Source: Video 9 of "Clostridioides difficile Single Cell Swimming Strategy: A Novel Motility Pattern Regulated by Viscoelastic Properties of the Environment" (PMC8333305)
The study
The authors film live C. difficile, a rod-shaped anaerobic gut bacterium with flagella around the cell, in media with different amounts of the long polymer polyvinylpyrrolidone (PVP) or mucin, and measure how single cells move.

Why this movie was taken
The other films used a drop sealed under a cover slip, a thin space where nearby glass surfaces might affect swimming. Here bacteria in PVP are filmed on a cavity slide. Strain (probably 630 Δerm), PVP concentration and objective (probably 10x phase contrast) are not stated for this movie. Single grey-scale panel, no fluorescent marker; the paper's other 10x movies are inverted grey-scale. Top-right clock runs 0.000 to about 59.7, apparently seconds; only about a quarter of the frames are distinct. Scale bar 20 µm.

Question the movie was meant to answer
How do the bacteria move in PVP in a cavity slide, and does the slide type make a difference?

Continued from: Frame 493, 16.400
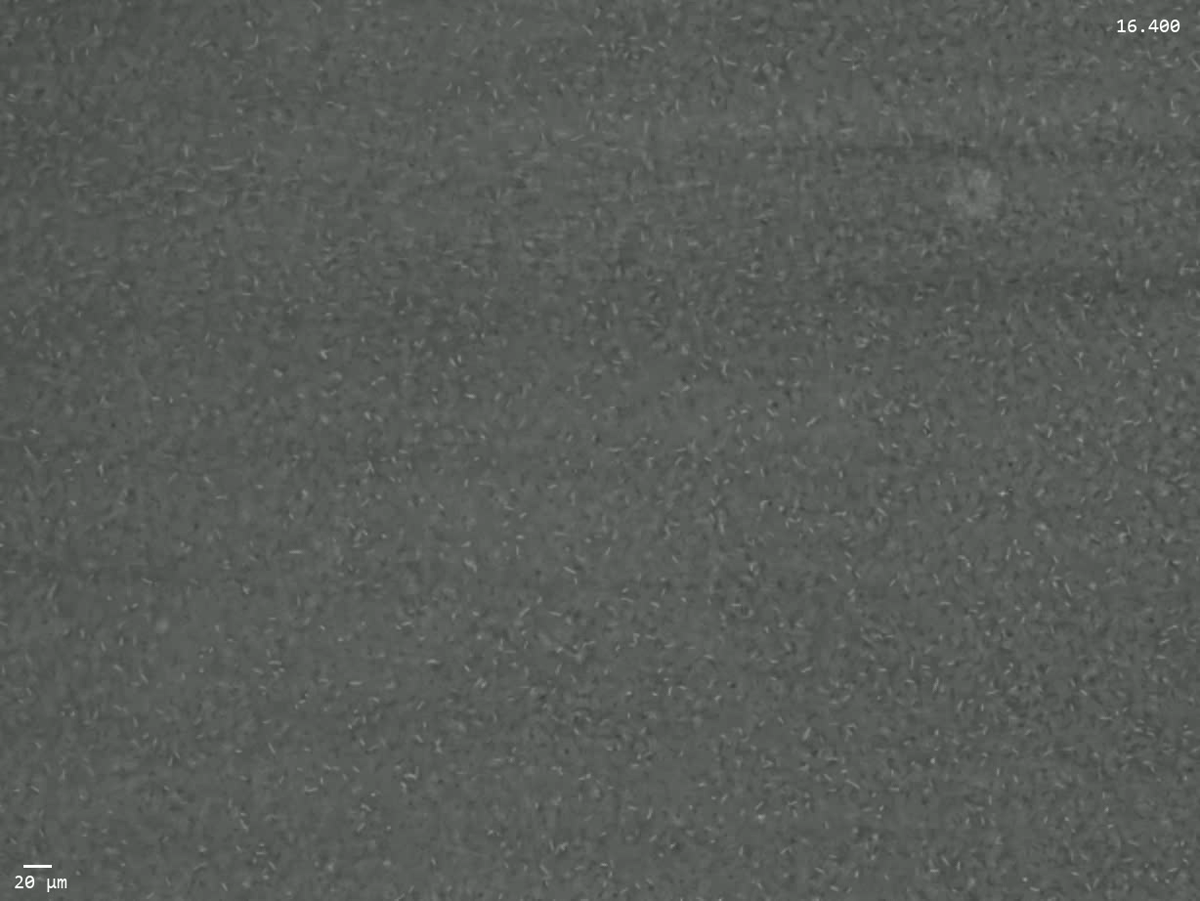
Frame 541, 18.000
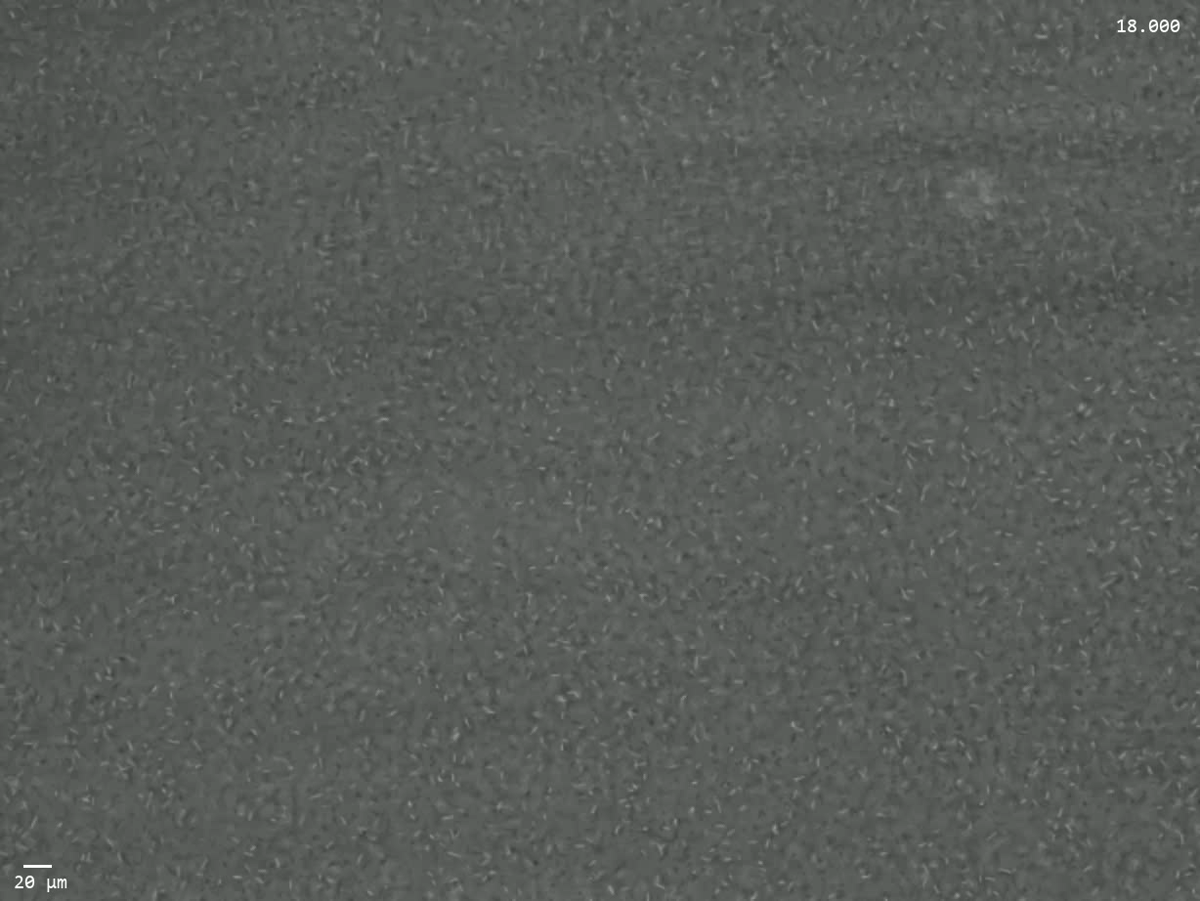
The cells are swimming independently within the layer in view. Short rods with mixed orientations stay visible across nearly the whole field for 1.6 s, with no zone of sharpness crossing it and only slightly clearer cells on the fainter side by the end. Sharp rods can be followed over several images, and most of their displacement lies along the body axis, at typically 3-4 µm/s. Brownian motion should move such a rod only about a micrometre per second and would not favour its axis so strongly, so flagellar thrust is the likely cause.

The overall pattern is lost faster than this swimming alone would require. Part of that is a shared slide of just under 1 µm/s, probably the sample still moving after the refocus, and part may be residual focus drift. Several small groups seem to keep the same positions for about 0.3–0.5 s before changing. Because the compression refreshes its detail about every 0.4 s, these holds are weak evidence for real pauses.

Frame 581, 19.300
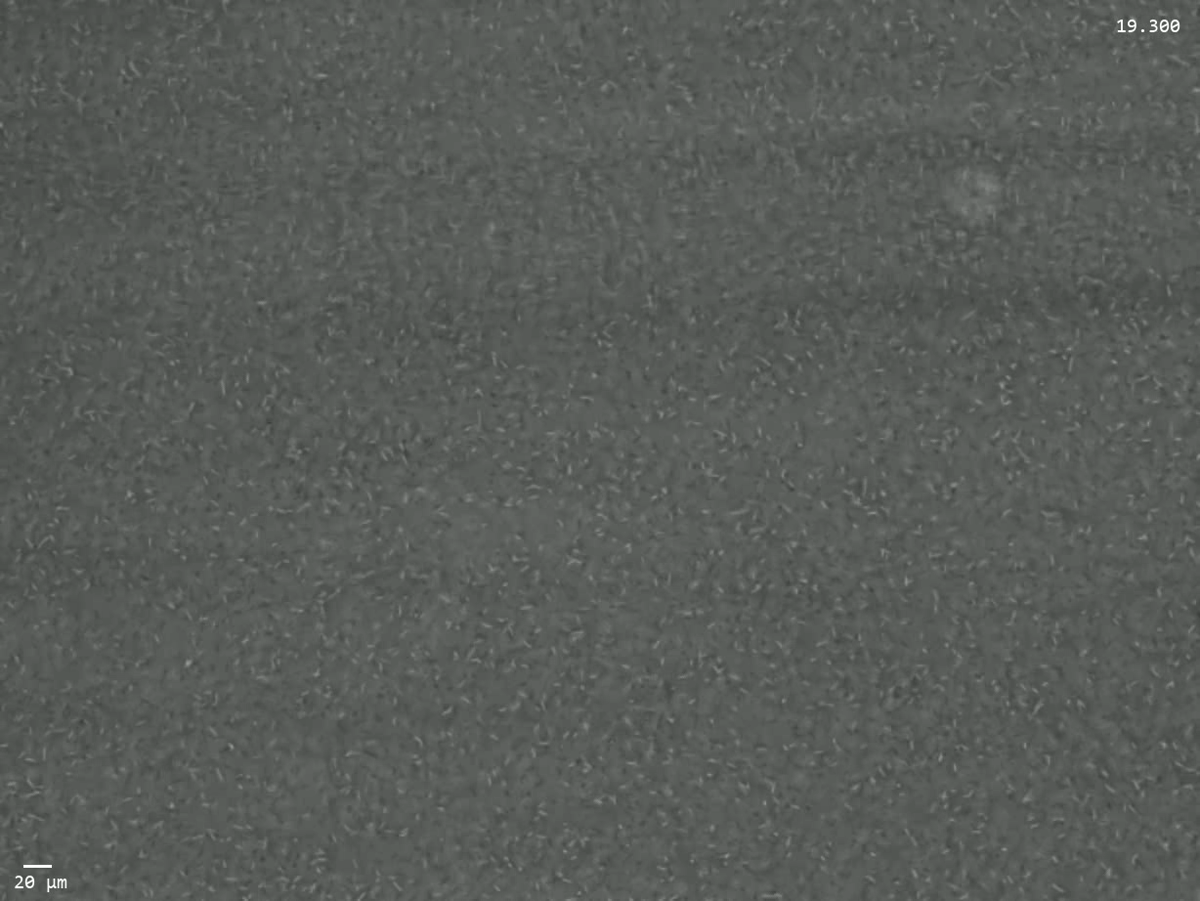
The cells keep swimming independently, with little net change in the population. Short, mixed-orientation rods stay visible across nearly the whole field for another 1.3 s. Their sharpness varies only slightly, and no crisp zone sweeps through, so a large focus change is not needed. Rods that can be followed still travel mainly along their own axis at a few micrometres per second, each in its own direction, which favours flagellar thrust over Brownian motion.

About half of the fine pattern is lost in 0.4 s, but this does not require unusual speed: a thin rod need move only a micrometre or two to spoil the match. A shared slide of about 1.3 µm/s, probably of the sample or medium, adds to the turnover, as may tilting out of the thin focal layer and compression. Few cells can be followed beyond 2 s here, so steady runs and back-and-forth swimming cannot be separated well in this interval.

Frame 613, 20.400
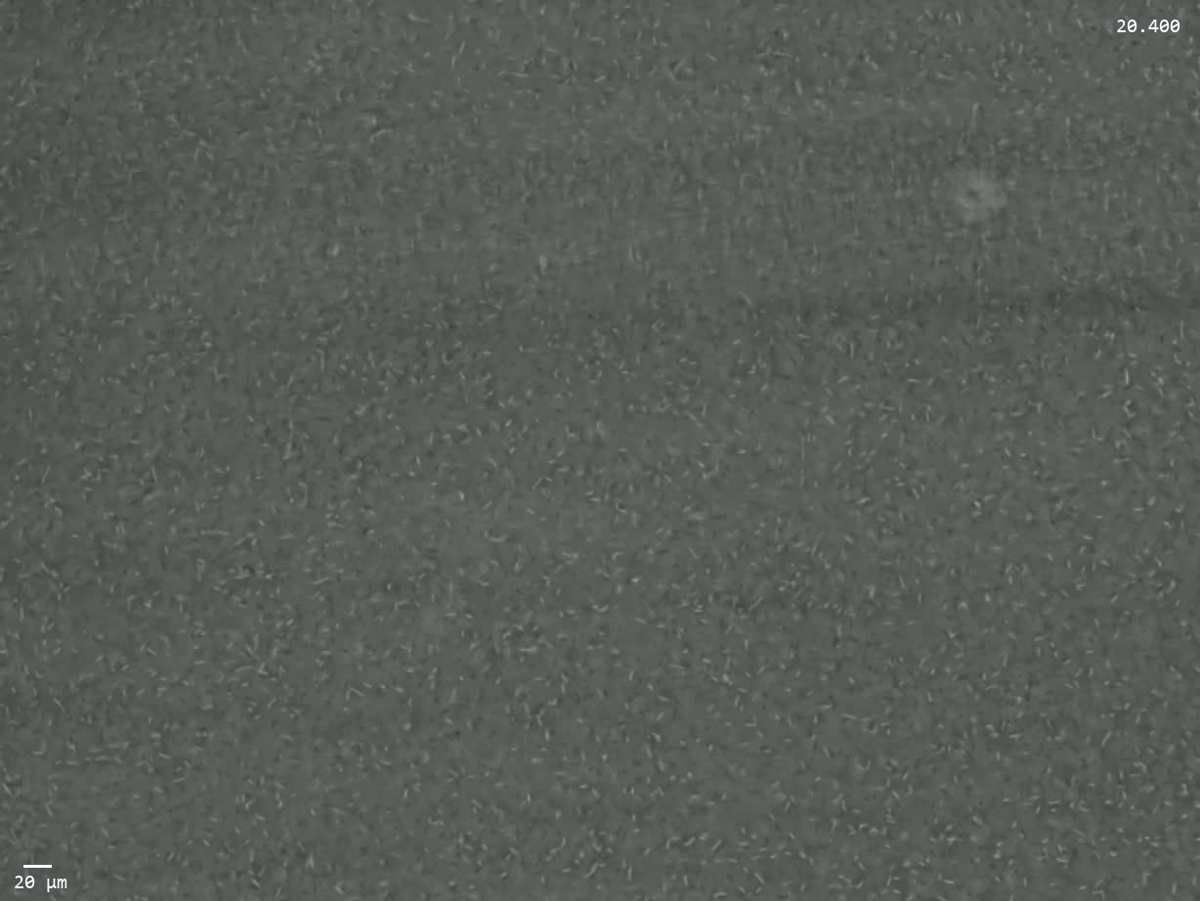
The population is in much the same state, and its cells continue to swim independently while the whole field slides by about 1.2 µm/s. That slide is shared by the cells and probably belongs to the sample or medium rather than to directed swimming. Short rods remain scattered and randomly oriented across nearly the whole field. Cells seem to leave and enter each area at similar rates, with no sign of gathering.

A few small groups hold their arrangement for about 0.2-0.3 s before becoming unrecognisable. This spans only two or three distinct images, too few to identify a real pause. Rods soften in one patch while neighbouring cells stay clear; there, slight defocus or compression could account for the turnover without any swimming. The interval adds little to the case for thrust.

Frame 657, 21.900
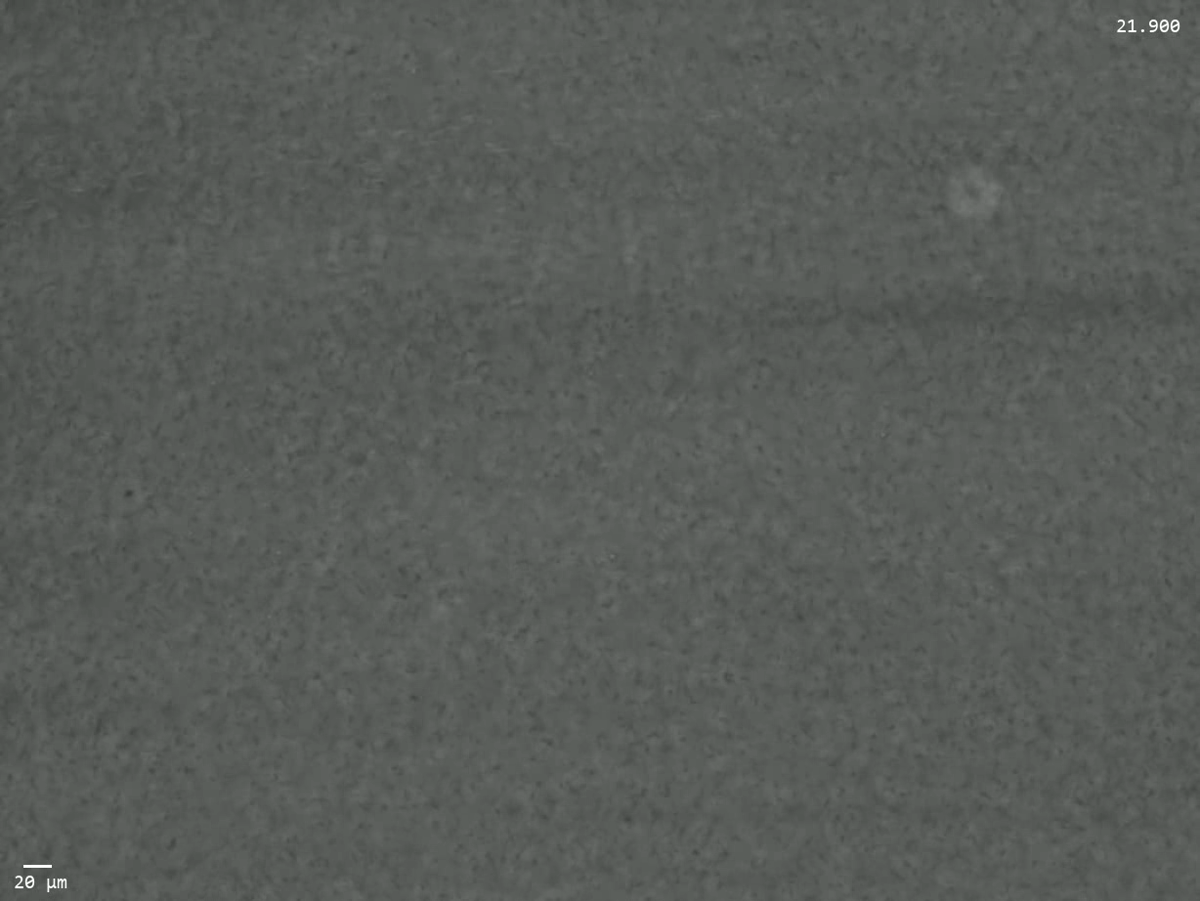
The cells have most likely slipped out of focus together, rather than leaving or ceasing to swim. Bright rods are distinct across most of the field for the first 0.2 s or so. They then soften progressively from one side to the other over about a second, leaving faint dark dots and a few weak streaks on the last side to fade. The loss crosses several hundred micrometres, too fast for swimmers, and no cells stream out or gather. Stopping or dying cells would remain visible, and settling through a thickened medium would be far slower.

The way out differs from the first blackout. Then, a crisp zone of long, flat-lying rods crossed the field before the cells were lost; now contrast only falls, and no such zone passes. Focus has therefore probably left on the other side of the cells, away from the flat layer. With no new sharp rods replacing those lost, the cells may fill a layer of limited depth beside that sheet, although lost image detail could hide deeper ones. Thrust and any slide effect cannot be judged here.

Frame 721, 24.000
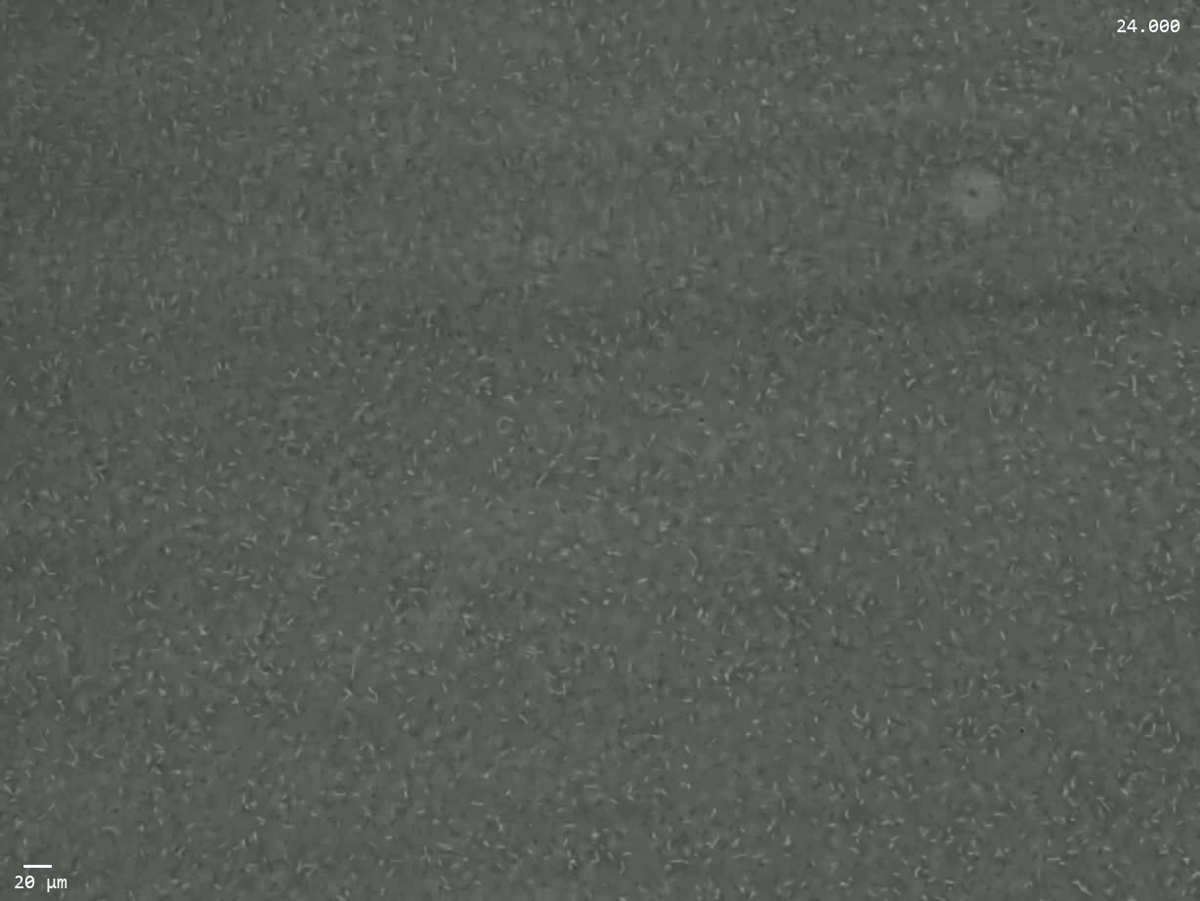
The cells are back in focus across nearly the whole field, confirming that the population had neither left nor stopped living there. For about 1.4 s they remain only faint dark dots. Bright streaks then emerge within about 0.3 s, and by the end they are distinct short rods. They sharpen in most places almost together, the side that had faded first lagging by only about 0.2 s, so swimmers could not have refilled the field this way. A quick focus shift back to a cell-rich depth fits better, again without passing a zone of long, flat rods.

The whole field also slides, reaching about 2.5-4 µm/s during the refocus, so the sample or medium moved at the same time. In one region the first streaks mostly share one direction, yet 0.4 s later the rods there point every way. The measured slide is too slow to smear rods much within one image, so compression or a briefer jolt is the likelier cause, since independent cells would not align and scatter so abruptly. The cells were blurred for too long to match before and after, so thrust and any effect of the slide cannot be judged here.

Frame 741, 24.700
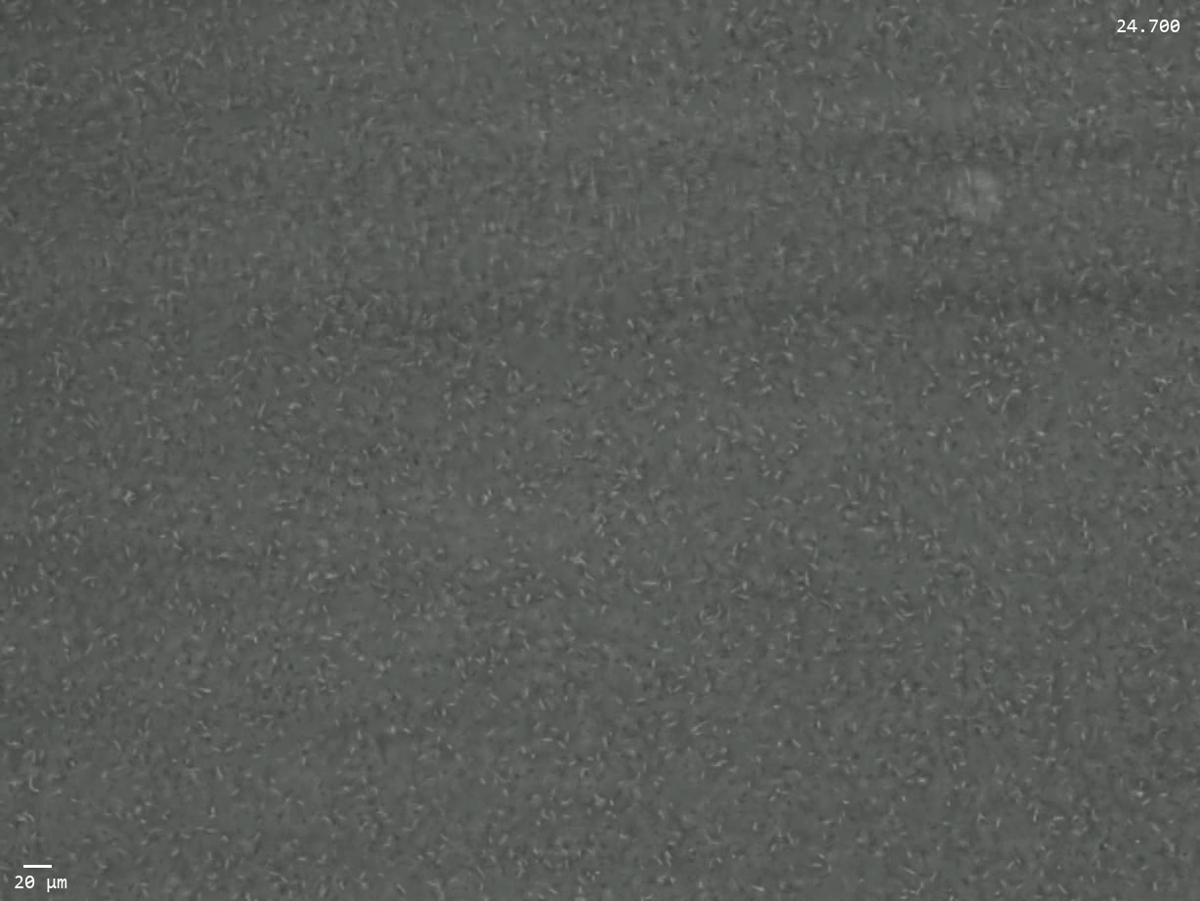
The cells probably continue to swim independently, now that the population is back in view, but this interval cannot show it well. Rods with mixed orientations stay visible across nearly the whole field for 0.7 s, becoming slightly clearer on the whole, with no sweeping zone of sharpness. The whole field still slides by about 2.5 µm/s, probably as the sample settles after the refocus. That slide and the last of the focus change account for part of the loss of local arrangements, so turnover here is weaker evidence of thrust than in still, well-focused views.

One patch, roughly 50 µm across, becomes locally crowded with distinct, variously oriented rods within about 0.3 s, about 2.5 times the average density nearby, and is still recognisable, slightly looser, at the end. Swimmers could cover part of that distance, but no cells are seen converging, so this is not evidence of attraction or collective behaviour. Chance crowding, cells rising into focus or locally restored image detail could explain it.

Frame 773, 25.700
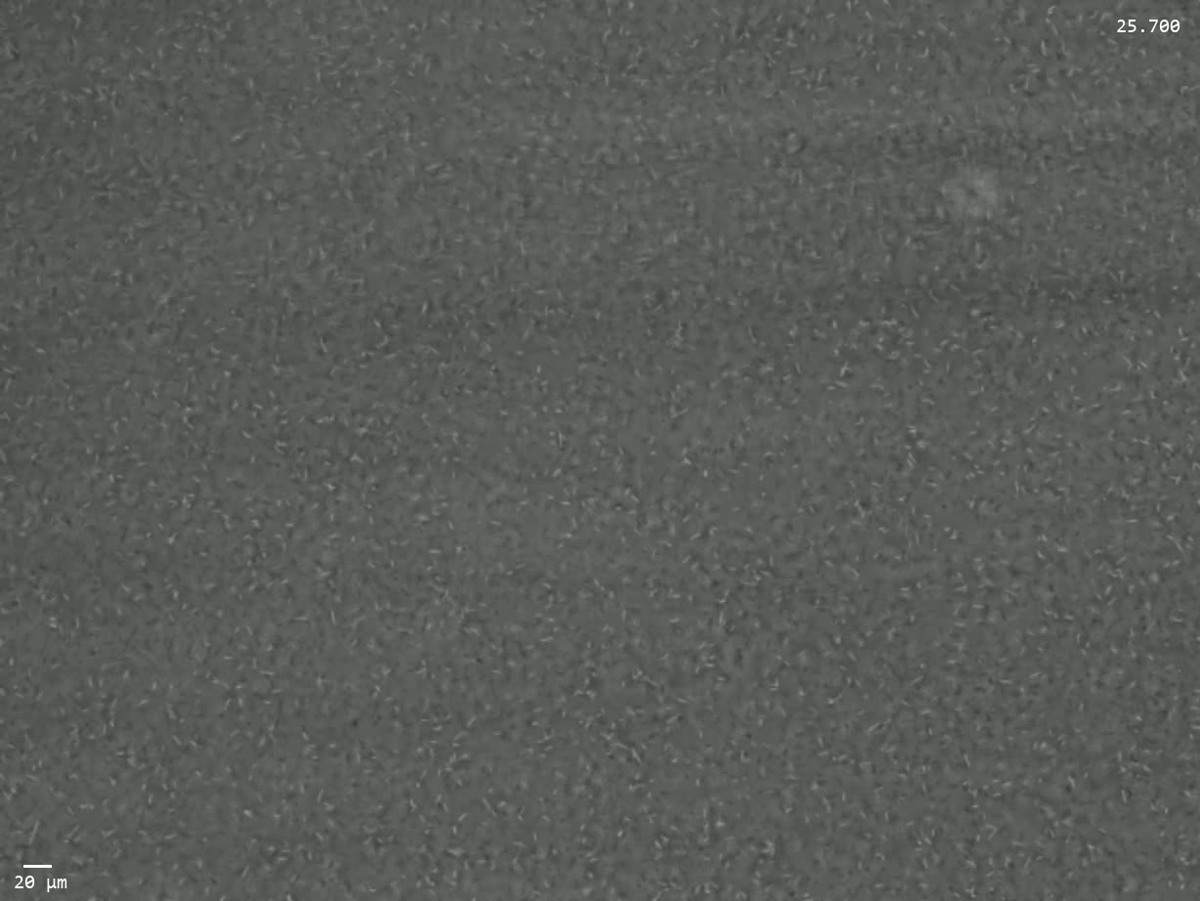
The crowded patch has dissolved, so its cells were probably never bound together. Its rods keep a recognisable arrangement for about 0.1 s, loosen by 0.3 s and are lost among their neighbours by about 0.5 s. *C. difficile* can aggregate through type IV pili in other conditions, but an adhesive clump should stay together or move as a unit. Chance crowding of independent swimmers, or cells briefly sharing the focal plane, fits better, though no individual can be followed leaving and compression could also redraw the patch.

A looser group becomes noticeable roughly 130 µm away by about 0.5 s and lasts about 0.3 s. It must be made of different cells, since the same ones would have needed to travel at over 200 µm/s, and crowding of this degree arises elsewhere in the field by chance. Rods otherwise stay dispersed and randomly oriented, while the whole field slides by about 1.6 µm/s and slows to rest near the end. Such a shared slide reports sample or fluid movement, so independent swimming has to be judged from motion along each rod's own axis.

